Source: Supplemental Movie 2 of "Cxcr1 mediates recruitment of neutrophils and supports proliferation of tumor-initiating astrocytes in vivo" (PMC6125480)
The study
The authors express human Kras in some brain astrocytes of transparent zebrafish larvae, as a model of the earliest steps of glioblastoma, and study how neutrophils and transformed cells affect each other.

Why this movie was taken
It is the oncogenic-Kras half of a pair; Supplemental Movie 1 is the control with wild-type Kras. Live, anaesthetised Tg(mpx:mCherry) larva, filmed in the hindbrain region from 3 days post-fertilization. Green: GFP-tagged KrasG12V driven by the astrocyte promoter gfap, expressed mosaically from an injected plasmid. Magenta: neutrophils (mpx:mCherry). Single panel; spinning disk confocal z-stacks, 20x objective, probably shown as maximum projections. The legend says 9 h; the printed clock runs 00:00 to 09:48, read here as h:min, about 29 min per frame over 21 frames. Scale bar 50 µm. The hindbrain border is not marked in the frames.

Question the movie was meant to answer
Where are neutrophils in and around a hindbrain containing KrasG12V-expressing astrocytes, and how do their number, position and movement behave over several hours?

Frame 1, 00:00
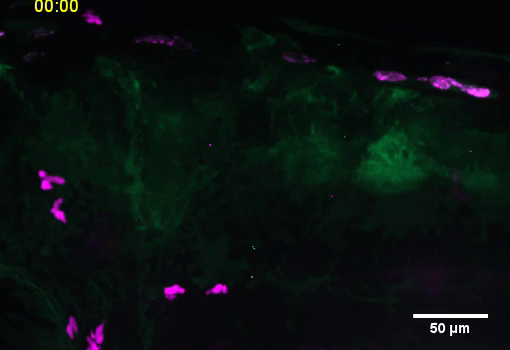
The system is a larval hindbrain in which scattered gfap-expressing glia carry an oncogene, with neutrophils nearby as possible responders. In zebrafish of this age, gfap marks mainly radial glia, which do much of the work of astrocytes and also act as progenitors. KrasG12V is insensitive to GAPs and so stays GTP-bound, driving MAPK and PI3K signalling; in other models such cells can release chemokines such as Cxcl8 that attract neutrophils. Neutrophils normally patrol tissues outside the brain and seldom linger in healthy larval brain (PMC9110401), so the question is whether they come in, stay or touch the transformed cells.

At the start, KrasG12V glia are patchy, as mosaic injection predicts. One dense cluster shows fine branching texture, consistent with Kras sitting on the membranes of glial processes, while a fainter column and wisps mark weaker expressers elsewhere. Seven compact, lobed, strongly mpx-positive cells, their shapes typical of motile neutrophils, all lie more than 100 µm from that cluster. One very faint, bent mpx signal lies only about 20–30 µm from its deeper side, perhaps a neutrophil at the limit of the imaged depth. Flattened, granular cells line the upper tissue margin, some within about 40 µm of the cluster; they could be neutrophils spread along a surface or vessel, or autofluorescent pigment cells. No neutrophil touches the bright cluster yet, and one frame cannot show who is moving.

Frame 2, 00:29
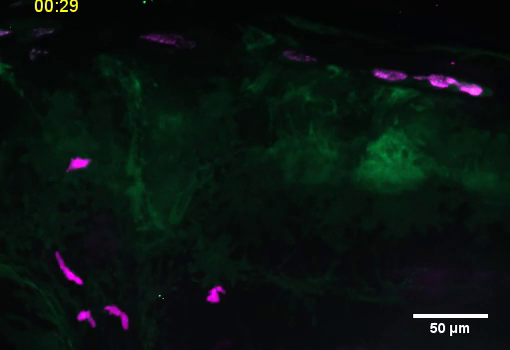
The neutrophils are crawling actively, while the KrasG12V glia and the cells along the upper margin hardly change. Among the compact mpx-positive cells, one has stretched into a thin streak about 25 µm long and another has drawn into a wedge with a short tail. Such shapes suggest actin-driven protrusion at the front and myosin contraction at the rear. Neutrophils in other zebrafish tissues cover several µm per minute, so 29 min is too long to match most cells with certainty; the nearest pairings imply net shifts of roughly 20–40 µm. One cell, on the lower side beside a star-shaped, weakly GFP-positive cell, reshaped almost in place. Compact cells fell from seven to five, including one lost above the margin, so some probably left the imaged volume.

The faint mpx signal beside the bright cluster is gone, so if it was a neutrophil it did not stay. The wedge-shaped cell lies nearer the faint glial column, but no neutrophil approaches the bright cluster, so this fits patrolling as well as attraction. The granular margin cells shifted only a few µm, which favours settled or autofluorescent cells over migrating neutrophils.

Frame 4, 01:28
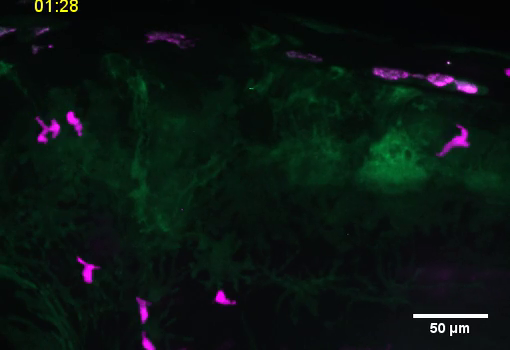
A neutrophil has now come close to the bright KrasG12V cluster. It entered from the side about half an hour earlier, then moved roughly 25–30 µm toward the cluster, stretching so that one thin end stops about 10 µm short in projection. No contact is seen, and because depth is collapsed, the cell could lie over the brain rather than in it. A chemokine released by the glia could guide it, but one approach fits chance patrolling equally well.

Traffic is general: compact mpx-positive cells rose from five to about eight, two of them cut by the image edge. A branched cell (or two touching) came in from the opposite side and now lies beside another neutrophil, well away from the cluster. One lower neutrophil pinched into two lobes and rounded again within a few µm, so remodelling shape does not require travel. The KrasG12V glia kept their pattern, and the granular margin cells again stayed put, as expected of resident cells or autofluorescence.

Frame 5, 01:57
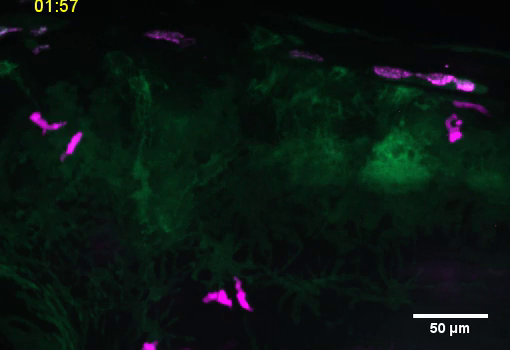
The neutrophil beside the KrasG12V cluster has stayed close without closing in. It withdrew the thin end that pointed at the glia and folded into a hooked shape, leaving its nearest part roughly 15–20 µm away in projection. Losing that extension weakens the case for steady chemotaxis; it is probably probing locally, switching which protrusion leads. A second, thinner and dimmer mpx-positive cell now lies between it and the upper margin, perhaps the one cut by the image edge before, and perhaps partly out of the imaged depth.

Neutrophils are also regrouping far from the cluster. Two now lie side by side at the lower side, where there was one, while two others nearby have vanished from their places. One of these could have crawled over at 2–4 µm/min, a normal neutrophil speed, but arrival from another depth is equally possible. The branched cell is now one bent cell, favouring a single neutrophil over two. About seven remain, so there is no net build-up, and the glia are unchanged.

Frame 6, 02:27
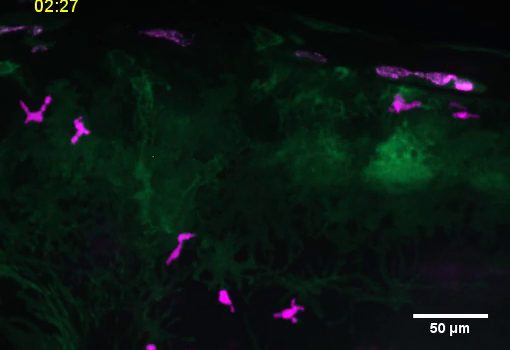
The neutrophil nearest the bright KrasG12V cluster has probably crawled about 35–40 µm around its upper side, given its old place is empty and a branched mpx-positive cell now sits between cluster and margin. It lies within roughly 10 µm of the bright glia, about as near as the first approach an hour earlier, and overlaps their fainter processes in projection; without depth, contact is unproven. It skirted the cluster rather than heading into it, so the glia may be holding it nearby or it may be following a tissue boundary. The thinner neutrophil stayed behind.

The lower pair has broken up: one cell probably moved about 35 µm away and sprouted several protrusions, while another stayed and rounded. A third, stretched and bent, now lies near the foot of the faint glial column. It could come from another depth, or the bent member of that pair may have been two touching cells. Two neutrophils far from the cluster also branched while moving little, so probing is widespread. About eight are visible, no clear build-up, and the glia are unchanged.

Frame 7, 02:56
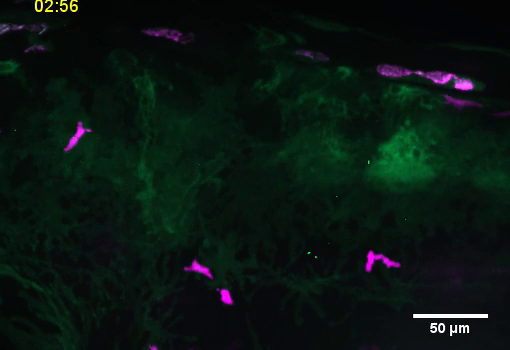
The neutrophil next to the bright KrasG12V cluster has not stayed: the space between cluster and margin is now empty of compact mpx-positive cells. The dim, stretched cell along the margin is most simply the thinner neutrophil seen there before, shifted only about 10 µm and still thin, so the visitor itself probably left the imaged depth or reached the image edge, where a faint trace now shows. It could instead be the visitor, moved 35–40 µm. Either way, the association was brief, which argues against firm retention by the glia.

On the deeper side, the many-armed lower neutrophil is gone and a bent cell appears about 70 µm away, roughly 45 µm from the cluster. If it is the same cell, it made about 2.4 µm/min net toward the glia, though arrival from another depth is possible. The neutrophil at the foot of the glial column probably moved about 20 µm to lie near a neighbour, which stayed put but swapped its tail for a small tip on the opposite side. One far neutrophil disappeared. About seven remain, with no build-up, and the glia are unchanged.

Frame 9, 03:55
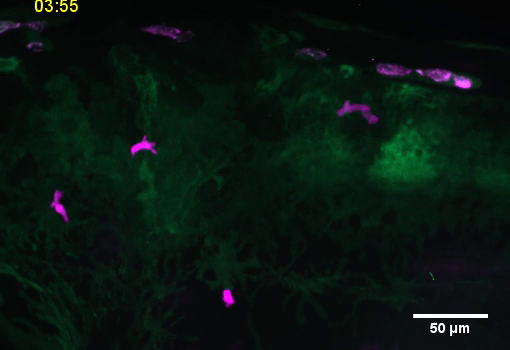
Neutrophils are still only visiting the KrasG12V glia, and they differ sharply in how they move. One that had been far from the faint glial column probably crawled about 45 µm in the first half hour, then shifted only some 10 µm in the second. It now lies across the column in projection, arched and with several short protrusions. That slowing fits local probing, perhaps of glial membrane, but a simple pause would look the same. Its compact neighbour on the lower side has barely moved in an hour, so arrest also occurs off the bright glia.

A dimmer, stretched neutrophil appeared about 15–20 µm from the bright cluster during the second half hour. It may be a returning margin cell, though arrival from another depth is as likely. The cell that seemed to head for the cluster from the deeper side has gone, weakening the case for directed approach. Compact neutrophils fell from about seven to four, so exits exceed arrivals. The glia and granular margin cells are essentially unchanged.

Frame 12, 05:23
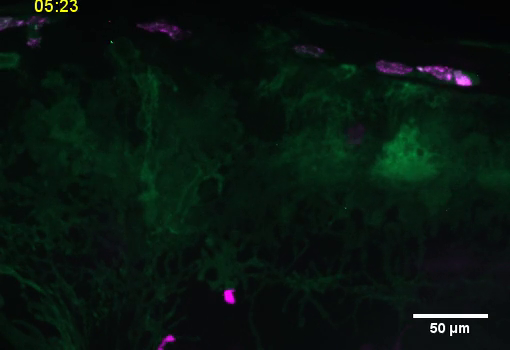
Neutrophils keep passing through without accumulating around the KrasG12V glia. The arched cell lying across the faint glial column had gone from there within half an hour. It is probably the branched neutrophil that then appeared about 60 µm away beyond the column's foot, having averaged roughly 2 µm/min, before it too disappeared. This makes the earlier slowing look more like a pause than lasting attachment to glia. Other neutrophils came and went at the lower edge.

The compact lower neutrophil stayed put, extending and withdrawing short protrusions, so its cortex is active although it does not travel.

Near the bright cluster, the dim stretched cell was replaced by a small signal at the margin, then a faint streak, and now a very faint round patch about 15 µm from the glia. One neutrophil sinking out of the imaged depth could explain this, but so could successive visitors; rounding and fading alone do not show death. Only two bright compact neutrophils remain, and the glia and granular margin cells are essentially unchanged.

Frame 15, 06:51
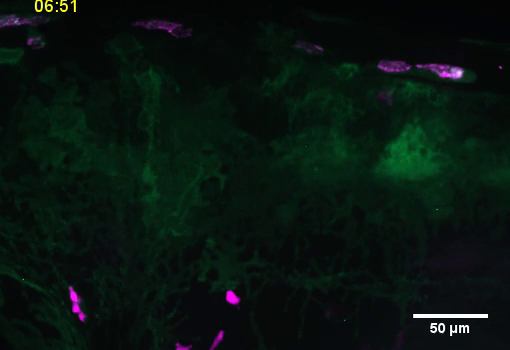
Neutrophil traffic has picked up again far from the bright KrasG12V cluster, from two bright compact cells to four, without recruitment to it. A second neutrophil joined the one at the lower edge within half an hour; both were then mostly cut off by the edge, and one now stretches back into the field. In the last half hour a beaded neutrophil about 25 µm long appeared among faint GFP-positive fibres. Its constrictions suggest squeezing between obstacles, but its origin, perhaps another depth, is unseen.

The compact neutrophil extended and withdrew one arm without travelling. It borders weakly GFP-positive branched processes in projection, so my earlier contrast with bright glia does not rule out local glial contact.

Near the cluster, the dim mpx signal shifted about 30 µm toward the margin, then moved back and forth by 10–15 µm while changing shape. That favours a living neutrophil at the limit of imaged depth over a dying one, and perhaps one lingering nearby, though successive visitors remain possible.

The glia keep their pattern, but the granular margin did change. The bright end of the chain above the cluster shrank over the last hour from a body about 11 µm long to a spot about 5 µm across, brighter in GFP, while its faint outline persisted. The cell's contents were probably gathered or engulfed, as pigment aggregation or phagocytosis might do, rather than a neutrophil crawling off.

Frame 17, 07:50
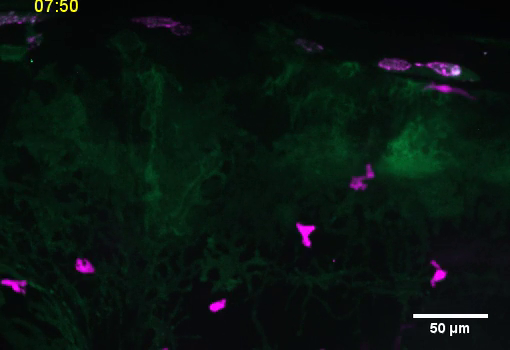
Neutrophil traffic rises to about seven compact or stretched mpx-positive cells, back near the early peak, and two of them now flank the bright KrasG12V cluster. The dim cell suspected of lingering there was gone by 07:21, while another dim signal had appeared at the nearby image edge. By 07:50 a neutrophil about 33 µm long lies along the margin. It may be that edge cell after moving roughly 40 µm, its shape suggesting confinement along a surface or vessel. A second, lobed neutrophil (or two touching) reaches within about 10 µm of the cluster's opposite side. Its origin is unseen and contact is unproven.

Attraction by the glia could explain this pairing, but arrivals are widespread: two neutrophils appear on the far side, another probably moved about 50 µm inward from the lower edge, and at 07:21 one lay briefly across the star-shaped cell beside the compact neutrophil. The compact neutrophil put out a tail, then shifted roughly 11 µm, so its long arrest was reversible. The glia and granular margin cells keep their form, and the GFP-Kras signal drifted slightly down rather than up, so nothing here points to rising oncogene expression as the trigger; Kras activity and chemokine release are not reported.

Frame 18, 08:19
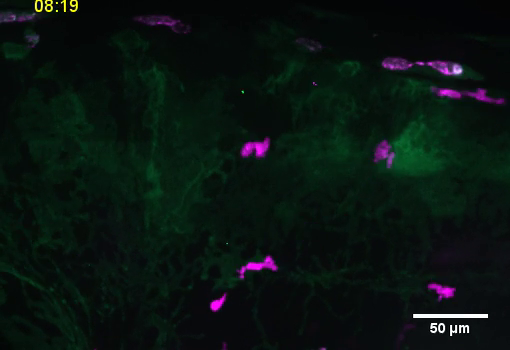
The neutrophil beside the bright KrasG12V cluster has now closed in on it. The dim, lobed mpx-positive cell probably advanced about 22 µm (roughly 0.8 µm/min net), and its smaller lobe now overlaps the edge of the bright glia in projection. This is the closest association with the cluster so far and fits attraction by a glial signal. However, such a slow net advance could also be meandering, and contact in depth is unproven.

On the cluster's other side, the margin neutrophil has shifted and lengthened from about 33 to nearly 50 µm with two thick parts, so it may now be two cells in file along a surface or vessel.

Elsewhere traffic continues without a net rise, at six or seven cells. The two far-side neutrophils have gone, and one of unseen origin appeared midway between the glial column and the cluster. The wedge-shaped cell is probably the one now stretched among weakly GFP-positive processes about 39 µm away, near the compact neutrophil, which stayed put and extended a tip toward it. The glia and granular margin cells are essentially unchanged.

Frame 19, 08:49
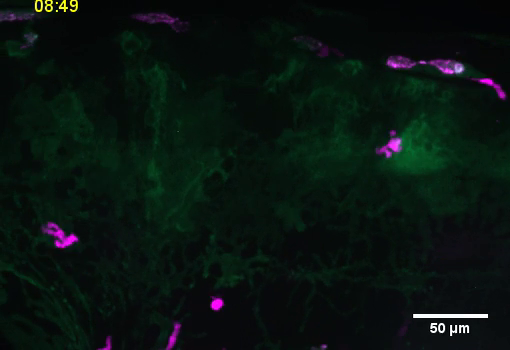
The neutrophil beside the bright KrasG12V cluster has stayed, unlike the earlier visitors. Its body shifted only about 5–7 µm and still overlaps the edge of the glia, for roughly an hour nearby in all. It has become brighter and put out several arms, with a small mpx-positive lobe set apart from the body, perhaps joined by a thin neck. Active probing while held locally fits an interaction with the glia, and the brightening may just mean a shift in depth. However, the compact neutrophil rests far from the cluster too, so slowing alone does not prove attraction.

The margin signal shortened from about 50 to 25 µm, consistent with one of two cells leaving or a single cell contracting. A dim mpx-positive patch appeared beside a granular margin cell.

Elsewhere turnover is fast: three neutrophils vanished and three appeared far from the cluster, leaving about six. The compact cell withdrew its tip and rounded once the stretched neighbour had gone. The bright glia are essentially unchanged.

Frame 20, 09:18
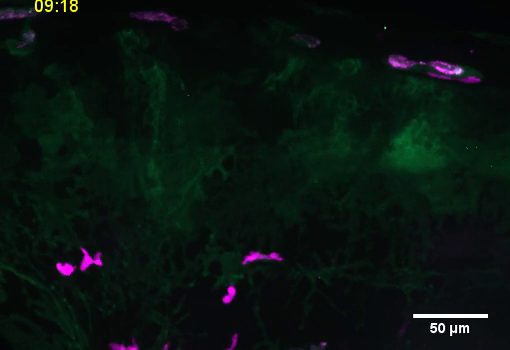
The neutrophil at the bright KrasG12V cluster has left. Despite about an hour nearby, my suggestion that it was being held now looks weaker: its stay was longer than other visits but reversible, and the glia it overlapped look essentially unchanged. It may be the stretched neutrophil now roughly 115 µm away near the compact cell, which would need about 4 µm/min, plausible for a neutrophil; leaving the imaged depth is equally possible.

At the margin, the mpx-positive streak probably slid about 25 µm back toward the granular cells and now lies flattened along one of them, which fits crawling along a surface or vessel. The dim patch beside another granular cell has gone.

Far from the cluster, two neutrophils sit where one hooked shape lay about 25 µm away, so that shape may have been two touching cells. The compact neutrophil became two-lobed and moved about 10 µm. With about eight visible, several cut by the edge, traffic rose slightly, but away from the bright glia.

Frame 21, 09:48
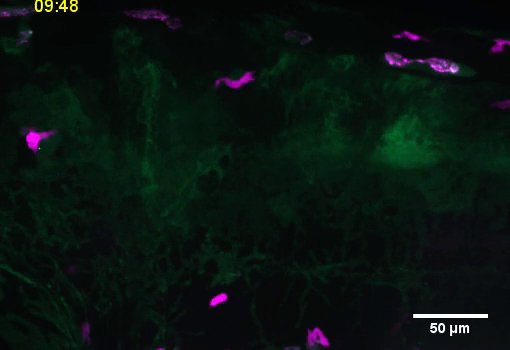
Neutrophils have redistributed widely, and the movie ends with none touching the bright KrasG12V cluster. The two far cells side by side are gone; one may be the branched neutrophil now over weakly GFP-positive glia about 85 µm away, which would need roughly 3 µm/min. The stretched cell near the compact neutrophil also vanished, while a wavy one appeared near the upper margin between the glial column and the cluster, about 120 µm off. At 4 µm/min that match is possible, but arrival from another depth fits equally well.

The margin streak has left the granular cell, whose mottled outline persists, so a migrating neutrophil had been lying against a resident cell. It may now be the thin cell just beyond it, and two more lie at the nearby image edge, all roughly 40–65 µm from the cluster. The compact neutrophil rounded and shifted only slightly.

With eight or nine visible, numbers match earlier peaks. Over nearly 10 h, neutrophils made repeated, reversible visits without lasting accumulation; whether KrasG12V makes visits more frequent requires the wild-type comparison.

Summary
KrasG12V glia, patchily expressing the transgene, kept their pattern for nearly 10 h while neutrophils crawled, reshaped and turned over around them. Oncogenic kras rapidly recruits neutrophils in zebrafish liver (PMC4508360), but no attractant is reported here.

At 00:00 seven compact neutrophils lay over 100 µm from the bright glial cluster, and one faint mpx signal lay 20–30 µm from it. One neutrophil approached by 01:28, skirted within about 10 µm at 02:27, and had left by 02:56. Compact neutrophils fell from about eight to two bright ones at 05:23, when only a dim mpx-positive patch lay near the cluster. Numbers rebounded from 06:51. The closest visit ran from 07:50 to 08:49, with overlap of the cluster edge in projection from 08:19; the cell was gone by 09:18. At 09:48 eight or nine neutrophils were visible, none at the cluster. GFP-Kras brightness rose by about a fifth until 02:56, then fell back. The wild-type movie also brightens and fades, so this probably reflects imaging rather than oncogene regulation.

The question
The movie answers this partly. Neutrophils occur along the upper margin, far from the cluster, over weakly GFP-positive regions and, briefly, near or at the bright cluster's edge (01:28–02:27 and 07:50–08:49). Their number fluctuates, with a low at 05:23 and a recovery by 09:48, without sustained accumulation. Plausible matches imply roughly 1–4 µm/min net movement, interrupted by pauses.

The paired wild-type larva shows only about one to four neutrophils per frame. Two seem to stay for most of the movie, one of them about 20–30 µm from the brightest glia. Numbers and turnover are therefore higher with KrasG12V in this pair, but nearness to glia alone does not need the oncogene. One larva each, with different expression patterns, cannot establish a cause.

Entry into the hindbrain and physical contact remain unproven because the border is unmarked and depth is probably collapsed. Gaps of 29 min leave many identities uncertain and could hide brief contacts.

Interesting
1. A compact neutrophil sat beside a weakly GFP-positive, star-shaped cell on the lower side from 00:00 to the end, probing but staying within about 15 µm. Local adhesion or a tissue niche could hold it. The wild-type larva also has a lingering neutrophil near similar branched structures, so oncogenic Kras is probably not required. I am fairly sure it is one cell, though replacement, especially around 01:57 when two lay there, could go unseen. Photoconverting it and filming every minute would test this.

2. Neutrophils stretched along the upper margin (07:50–08:49), and one lay against a granular cell at 09:18. They may follow a vessel or meningeal surface as an entry or exit route. I am fairly sure of the alignment, but not of the structure. A vessel reporter with depth-resolved imaging would identify it.

3. The bright end of the granular chain above the cluster compacted between 05:23 and 06:51, from about 11 µm long to a spot about 5 µm across that shines brighter in GFP and persists to the end, inside a lasting faint outline. Pigment granules may have aggregated, or one cell may have engulfed another's material; autofluorescent pigment cells do occur on the zebrafish dorsal head (PMC5423774). I am sure of the compaction but unsure of its cause. Spectral imaging in mpx:mCherry-negative siblings, and filming every minute, would separate these.

